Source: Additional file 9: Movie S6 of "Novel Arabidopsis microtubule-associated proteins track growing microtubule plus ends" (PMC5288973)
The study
The authors study two related Arabidopsis microtubule-associated proteins, GPT1 and GPT2. They tag them with GFP and film them in living plant cells, in normal plants and in mutants lacking other microtubule-associated proteins, to see where they sit on microtubules and what that depends on.

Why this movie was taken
SPR1 is a plant-specific microtubule-localized protein, and this movie shows GPT1 in the spr1 null mutant. It shows interphase root epidermal cells of an Arabidopsis seedling in one merged panel, a narrow vertical strip. Magenta is mCherry-TUB6, a tagged beta-tubulin that labels cortical microtubules; green is GFP-GPT1; overlap looks white. Imaging is by spinning disk confocal microscope, the two colours taken one after the other (exposures 0.2 s for mCherry, 0.5 s for GFP), so they are slightly offset in time. The methods give 2 s between images for interphase cells; no clock is printed. 78 frames. Scale bar 5 µm.

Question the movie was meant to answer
In cells without SPR1, where is GFP-GPT1 relative to the cortical microtubules, and how does its distribution change over time?

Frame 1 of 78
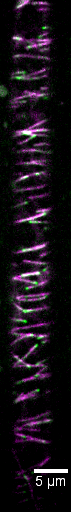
This elongated root epidermal cell carries a cortical array of microtubules against its plasma membrane, mostly transverse or slightly oblique to the long axis, as the mCherry-TUB6 filaments show. In plant cells generally, such arrays guide cellulose synthase, so that new wall resists widening and the cell lengthens. With no centrosome, the array organises itself: microtubules are nucleated at the cortex, often from existing ones, their plus ends alternately grow and shrink, their minus ends, once free, slowly lose subunits, and encounters between them produce bundling, crossing or collapse. Proteins that ride growing plus ends, including EB1 and SPR1, help tune this behaviour. Here SPR1 is absent, which tests whether GPT1 needs it to find its place on the microtubule.

At this moment GFP-GPT1 is unevenly spread. It forms compact spots at the tips of several microtubules, with two clear examples in the close-up, while weaker signal lies along some shafts and brighter overlap covers a few, possibly bundled, segments. So GPT1 still binds microtubules and enriches at some ends without SPR1. A single frame cannot say whether those ends are growing plus ends. If they are, the spots should advance with the lengthening polymer and fade when growth stops; if they are static lattice patches, they should stay put.

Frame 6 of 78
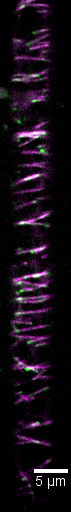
GFP-GPT1 is tracking growing microtubule ends even though SPR1 is missing. The two end spots singled out earlier move in opposite directions across the cell, roughly 1 to 1.5 µm in about 10 s, with mCherry-TUB6 polymer extending behind them; near the top of the cell and lower down, other filaments also lengthen behind a GPT1-marked tip. This answers the open question for these spots: they are not static lattice patches. Opposed comets also show that neighbouring transverse microtubules have mixed polarity.

The speed fits plant plus-end growth. GPT1 probably exchanges rapidly at the young end, perhaps through EB1, rather than riding as fixed cargo; partner binding is not visible here.

Disassembly runs alongside. One oblique, crossing microtubule carried GPT1 at its tip, lost most of that signal, then shortened back and disappeared within a few frames, as expected if enrichment requires growth. Weaker shaft and bundle signal persists, and some may come from comets passing along bundled microtubules.

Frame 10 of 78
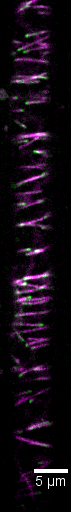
GPT1 keeps moving with growing microtubule ends in this *spr1* cell, and this interval shows how it also comes to light up bundles. In the close-up, one GPT1 spot advances about 1.4 µm in 8 s, roughly 10 µm/min, along an existing transverse microtubule, with brighter tubulin behind it; new polymer is probably adding alongside old. In the thick bundle above, two spots follow each other in the opposite direction, so at least two same-polarity ends seem to be growing within it. This strengthens the idea that part of the bundle signal comes from passing comets, although weaker lattice binding remains possible.

GPT1 also leaves an end. One spot reaches the cell's side edge, slows and fades while its microtubule persists, suggesting paused growth or an end curving out of focus. Elsewhere, a short oblique microtubule without a clear GPT1 spot disappears. Meanwhile, a steeply oblique microtubule extends behind its GPT1 tip, so the array is still being remodelled.

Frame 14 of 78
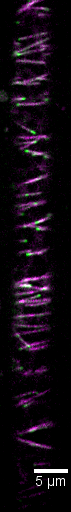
Growing plus ends keep recruiting GPT1 without SPR1, while nearby polymer is lost. In the close-up, the GPT1 comet that had followed a transverse microtubule now leaves that track at a shallow angle and advances about 1.3 µm in 8 s, with thin tubulin behind it. Its path and pace are continuous from the cell's side edge, so this end was not newly nucleated here: it grew alongside older polymer and then diverged from it. Just above, GPT1 creeps forward, splits briefly into two lobes, then stretches along the polymer, probably two ends growing close together at uneven speeds.

In the upper half of the cell, one short transverse microtubule loses its GPT1 tip and disappears within about 6 s, again tying enrichment to growth. Below it, an oblique microtubule grows toward a transverse bundle with GPT1 still at its tip; the outcome of that encounter is not yet visible. The bundle itself dims and thins, suggesting that some of its members have shortened. Not every spot is an obvious comet: one near a junction in the close-up hardly moves, perhaps marking a stalled end or lattice binding.

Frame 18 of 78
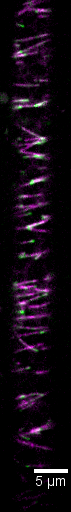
Growth and loss now separate clearly in this *spr1* cell. In the close-up, the diverging microtubule keeps growing behind its GPT1 comet, adding about 1 µm in 8 s, and the comet fades as it nears the cell's side edge. Above it, another end slows and loses GPT1, along with the bright stretch behind it, as expected if that stretch marked recently grown polymer. The topmost bundle of the close-up, bright at the start, has thinned and now breaks, leaving a gap near one side.

The shrinking ends carry no clear GPT1 comet. A transverse microtubule near the top retracts from one end by more than 3 µm in 8 s, about 25 µm/min. Arabidopsis plus ends shrink at about 19 µm/min and minus ends at only about 1.4 µm/min in other epidermal cells (PMC5443160), so this is probably plus-end catastrophe. A member of the close-up's lower bundle also retracts.

New GPT1 spots appear at the cell's side edge and move inward, perhaps newly nucleated ends or ends entering focus. The oblique microtubule noted earlier reaches the transverse bundle and survives the encounter, though crossing and bundling cannot be distinguished.

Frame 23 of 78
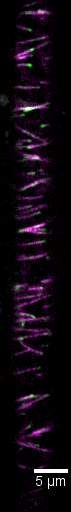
Catastrophe is reversed in this *spr1* cell, and GPT1 returns with the renewed growth. The transverse microtubule near the top that had just retracted without a comet stops at a short stump; within one or two frames GPT1 reappears at its end, and polymer lengthens again along the same line at about 9 to 10 µm/min. This is a rescue, and it links GPT1 to the growing state of a single end rather than to particular microtubules. Lower in the cell, two other transverse microtubules lengthen steadily at about 8 to 9 µm/min behind GPT1.

The close-up shows two growing ends leaving almost the same place. A compact GPT1 spot near the side edge resolves into two. One travels about 1.8 µm in 10 s, drawing out a curved microtubule. The other moves nearly along the cell axis and appears past the neighbouring transverse microtubule, so that encounter did not stop it. Local nucleation or two ends entering focus could explain the shared start.

In an upper bundle, by contrast, a GPT1 end advances for about 6 s, then stalls and dims. One transverse microtubule in the close-up is abruptly reduced to two remnants without bright GPT1 tips, through severing or loss of one of two overlapping polymers.

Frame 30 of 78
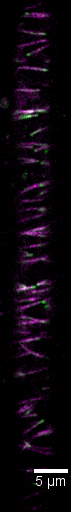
Growth from opposite sides closes a gap in this *spr1* cell, with GPT1 on both ends. In the bundle that had broken just below the cell's middle, a GPT1-tipped segment grows in from each side edge; the two comets meet after about 14 s, and thin polymer again links the sides. As they are antiparallel ends, they probably overlap rather than join.

Assembly and loss also run side by side in the close-up. A GPT1-tipped microtubule growing in from the side edge extends obliquely by about 1.8 µm in 14 s, roughly 8 µm/min. Meanwhile the oblique microtubule that had earlier grown to the transverse bundle, now with only faint shaft signal, shortens and vanishes within about 10 s.

Beneath the bright bundle, one GPT1 end heads to one side edge, then others follow each other the opposite way along a shared track. Such tandem, mixed-polarity growth probably supplies much of the bundle's GPT1 signal. Near the top of the cell, two transverse microtubules, one of them the rescued one, grow steadily almost to the side edge, where their comets dim, as earlier ones did. SPR1 is evidently not needed for sustained tracking.

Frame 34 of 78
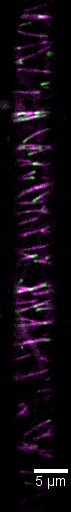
GPT1 stays with growing ends in this *spr1* cell, and the bundle whose gap had just closed now thickens. One comet passes the meeting point and runs on along the bundle toward the far side edge at about 10 µm/min, so more than one polymer soon spans the former gap. In the close-up, two GPT1-tipped ends enter from the opposite side edge and run almost parallel, each advancing about 1.3 µm in 8 s. The upper follows an existing microtubule, leaving brighter tubulin behind it; the lower draws thin polymer into bare cortex, so GPT1 does not need an older microtubule as a track.

Higher in the cell, faint GPT1 signal resolves into two adjacent tips with tubulin behind them, probably young microtubules nucleated close together. The oblique microtubule beneath the bright bundle keeps growing, about 1.3 µm, with a compact GPT1 tip.

Loss again lacks clear comets: one arm of a fork disappears, and an oblique microtubule in a lower crossing retracts to a stump at about 25 µm/min, as after catastrophe. The whole array brightens by about a third in one frame here, a focus change, so brightening alone is not new polymer.

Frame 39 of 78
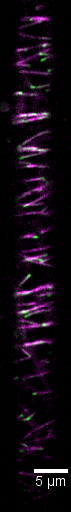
GPT1 keeps marking growing ends in this *spr1* cell, and neighbouring microtubules show how closely it follows their fate. Above the cell's middle, two short, adjacent microtubules both start with GPT1 tips; one keeps its comet and grows about 1.4 µm in 10 s, while the other loses GPT1, shrinks and disappears. A short oblique microtubule nearby, without a comet, is also gone within about 6 s. In the lower half, the oblique microtubule that had collapsed to a stump regains GPT1 at its end and regrows along its old path, the second apparent rescue in this cell; a new microtubule starting at the same place is the alternative.

In the close-up, the parallel pair advances, the upper at about 11 µm/min. The upper comet meets an opposing one on the same track, and their signals merge, so antiparallel ends probably share this bundle. Whether they pass is not yet visible.

An oblique microtubule higher up reaches a bundle and loses its GPT1 comet but survives, suggesting that contact paused growth or that its end joined the bundle. Another steeply angled microtubule grows away beside the restored bundle, possibly a new branch.

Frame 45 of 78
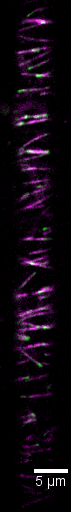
Growing ends keep their GPT1 without SPR1, and the head-on meeting in the close-up is now partly resolved. One end emerges and moves about 0.7 µm along the shared bundle, then stalls and dims. No clear comet continues the opposite way, so that end may have paused. Higher in the cell, two other opposing comets converge on one track, merge and then dim, their fate likewise unresolved.

Below the close-up, an oblique microtubule grows about 2 µm in 12 s (roughly 10 µm/min) with GPT1 at its tip. Another, above it, stops advancing and loses its comet while its polymer persists, so pausing alone, without shrinkage, is enough to lose enrichment.

A short GPT1-poor microtubule in the close-up retracts mainly from one end and vanishes. The thick bundle above it breaks abruptly, while a comet on the remaining piece advances toward the gap at about 8 µm/min. Severing is possible, as is rapid shrinkage of a member bridging the gap.

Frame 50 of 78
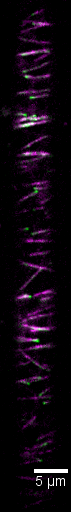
Pausing proves reversible in this *spr1* cell. The oblique microtubule near the middle that had stopped and lost its comet regains GPT1 at its tip, grows about 1 µm, then reaches a transverse microtubule and loses the comet again without shrinking. The same end therefore gained and lost GPT1 with each change of growth state, and contact probably caused the second pause.

Near the top, the two comets that had merged separate and move on in opposite directions along one track, at about 9 to 10 µm/min, so antiparallel ends can pass within a bundle without stopping each other. In the paired bundles of the close-up, GPT1 patches advance the same way; the upper resolves into two ends side by side, while the lower leaves a longer GPT1- and tubulin-rich stretch, perhaps several ends in close succession. Another GPT1 end enters beside them from the same side edge.

Below the oblique microtubule, a GPT1 tip creeps into the broken bundle's gap at about 5 µm/min but does not close it. By contrast, a transverse microtubule below the paired bundles fades within about 8 s, without a clear GPT1 comet; loss of focus is possible.

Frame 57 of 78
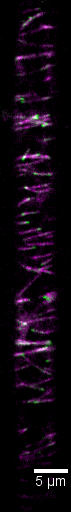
Some of the cell's bare cortex is being refilled in this *spr1* cell. Around its middle, several short transverse microtubules appear and lengthen behind GPT1 tips, some in opposite directions, at about 7 to 9 µm/min. A focus change brightens the array slightly near the end, but their growth began before it.

In the close-up, two GPT1-marked ends share one pace and direction, one covering about 1.8 µm in 14 s. The curved bundle above is more revealing: a GPT1 comet advances the other way until the polymer ahead of it abruptly vanishes. The comet's own microtubule remains, still GPT1-tipped. GPT1 had therefore marked one end within a bundle, and that end survived its partner's loss.

Higher up, a transverse microtubule loses GPT1 first, then retracts from that same end, as after catastrophe. An oblique microtubule opens a gap behind a GPT1-tipped front piece that turns to a steeper angle and reaches across a bundle. The rear shrinks to a stub about 1 µm long, where GPT1 then reappears. Severing would explain this, but so would a new branch on a parent that is shrinking. The end at the broken bundle's gap stalls and loses GPT1.

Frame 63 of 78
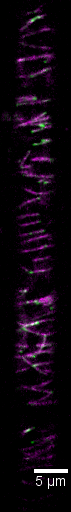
GPT1 follows growing ends through gap closure and a change of direction in this *spr1* cell. Just above the close-up, GPT1-tipped ends approach from both sides of what is probably the bundle that broke earlier; the one that had stalled barely moves, while the opposing end crosses most of the gap, and polymer again spans it, as happened at this site once before.

In the close-up, a bright GPT1-tipped segment lies along an oblique bundle, then points nearly along the cell axis within 2 s. That is too fast for growth, so a poorly anchored free end probably swung away. It then crosses one transverse bundle and grows at about 6 µm/min, until it reaches the next microtubule, where GPT1 dims. The crossed bundle opens a gap only after its own comet fades.

Higher up, the stub left behind the earlier gap is regrowing behind a GPT1 comet at about 9 µm/min, so its shrinkage has ended in apparent rescue. Near the cell's middle, the oblique microtubule that had paused at a transverse one now retracts by more than 2 µm with no GPT1 at its end, as if the long pause at the encounter gave way to catastrophe.

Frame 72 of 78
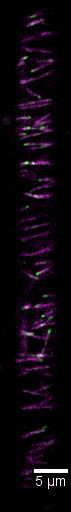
Pausing at a crossing is reversible in this *spr1* cell, and GPT1 marks the renewed growth. A steeply angled microtubule, probably the one that swung earlier, holds its tip against an oblique neighbour for about 8 s, then crosses and extends about 1.1 µm in 10 s, with a strong GPT1 comet. The encounter therefore delayed it rather than triggering catastrophe.

In the close-up, the polymer spanning the top bundle's old gap does not last: within 2 s the part ahead of the advancing GPT1 end is lost. That end keeps going and refills the space at about 7 µm/min, with a second comet following, so the partner that vanished was a different filament. In the bright oblique bundle below, GPT1 advances about 2 µm at one end. The opposite end suddenly leaves the junction, losing about 1.2 µm within 4 s without a comet there, through severing or rapid loss of a bundled partner.

Higher up, a microtubule emerges near a transverse one and grows at about 8 to 9 µm/min, diverging sharply, perhaps as a nucleated branch. Its GPT1 tip is visible almost from the outset, so SPR1 is not needed to load young ends.

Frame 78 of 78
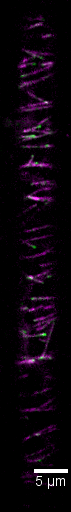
GPT1 marks both new branches and growth transitions to the end of this *spr1* record. Near the cell's middle, a GPT1 spot appears beside a transverse microtubule and moves obliquely away at about 9 to 10 µm/min, drawing out polymer as a nucleated branch would. Another GPT1 tip leaves a bright bundle higher up at a steep angle, either a branch or an end escaping the bundle.

In the close-up, the topmost comet sustains about 9 µm/min; the oblique one below grows similarly, then stalls as GPT1 dims. In the bundle between them, one segment disappears while GPT1-tipped ends close in from both sides, refilling much of the space before both comets fade. The steeply angled microtubule reaches further oblique polymers and loses its comet but survives.

In the upper half, a transverse microtubule loses GPT1, then shrinks away within about 6 s. Across the movie, GPT1 therefore tracks growing ends, probably plus ends, without SPR1, alongside weaker shaft signal, and returns to ends that resume growth. Whether SPR1 tunes its amount requires matched wild-type cells.

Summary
This root epidermal cell maintains a cortical microtubule array, mostly transverse, by continual growth, pausing, loss and rescue of individual filaments. Without SPR1, GFP-GPT1 still forms comets on growing ends. Within 10 s, GPT1-tipped ends move in opposite directions across the cell, showing mixed polarity. Comets mostly advance at about 7–9 µm/min, a few at 10–11, assuming 2 s per frame; published Arabidopsis plus ends grow at about 7.4 µm/min (PMC5443160). By 34 s, a transverse microtubule without a clear comet has retracted more than 3 µm in 8 s, probably after catastrophe; from 36 s the same end regrows behind GPT1. An oblique microtubule appears to repeat this at about 60–70 s. One bundle site breaks at about 34 s, is closed at 58 s by GPT1-tipped ends from both sides, breaks again at 86 s and is spanned again by 122 s, briefly. Parallel, tandem and opposing comets share bundles, and opposing ones can pass. Ends that stop growing lose GPT1 even where polymer persists, and regain it on resuming. The array turns over but keeps its largely transverse order.

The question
Without SPR1, GPT1 concentrates at growing microtubule ends, probably plus ends, with weaker signal along shafts and bundles. It advances as polymer extends behind it, fades when growth stalls, and is not clearly seen on shrinking ends. Frames 1–6 establish the tracking; frames 14–30 show one microtubule losing GPT1, shrinking, then regrowing with it; frames 40–50 show loss on pausing and recovery. The movie answers clearly where GPT1 sits and how it changes: SPR1 is not required for end-tracking. The study's wild-type root movie shows similar comets at a broadly similar pace (median about 8.5 µm/min against 7.3 here, measured over whole tracks), but one cell each cannot show whether SPR1 tunes speed or comet brightness. GFP signal also falls about fivefold, so faint late comets may be missed. Plus-end identity is inferred, and some bundle signal may be passing comets.

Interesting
GPT1 follows the growth state of a single end: it leaves on pausing or before shrinkage (frames 45, 57, 78) and returns with rescue or renewed growth (frames 19, 36, 46, 67). I am fairly sure of the association. EB1 may provide the link: in the study's two-colour movie GPT1 is about 2.5 times stronger at EB1 spots than elsewhere on its tracks, and in the *eb1* triple mutant movie I find fewer steadily moving GPT1 spots, and slower ones. Both are single cells. Filming tubulin with GPT1 in *eb1* mutants would show whether its growing ends are bare.

Bundles hold several independently growing ends, sometimes opposed, and gaps can refill from either side (frames 30, 50, 62, 78). This redundancy could preserve array order during turnover. I am confident of multiple ends, less so of true repair, since members overlap and one refilled gap reopened within seconds. Super-resolution imaging or photobleached marks on tubulin would show whether new polymer fills the gaps.

One microtubule opens a gap behind its tip; the front piece keeps GPT1 at a new, steeper angle while the rear shrinks to a stub, which later regrows with GPT1 (frames 50–63). Severing would leave an intact growing end and a new unstable one; a branch on a shrinking parent would look similar. Imaging labelled katanin, or comparing such gaps in a katanin mutant, would test it.

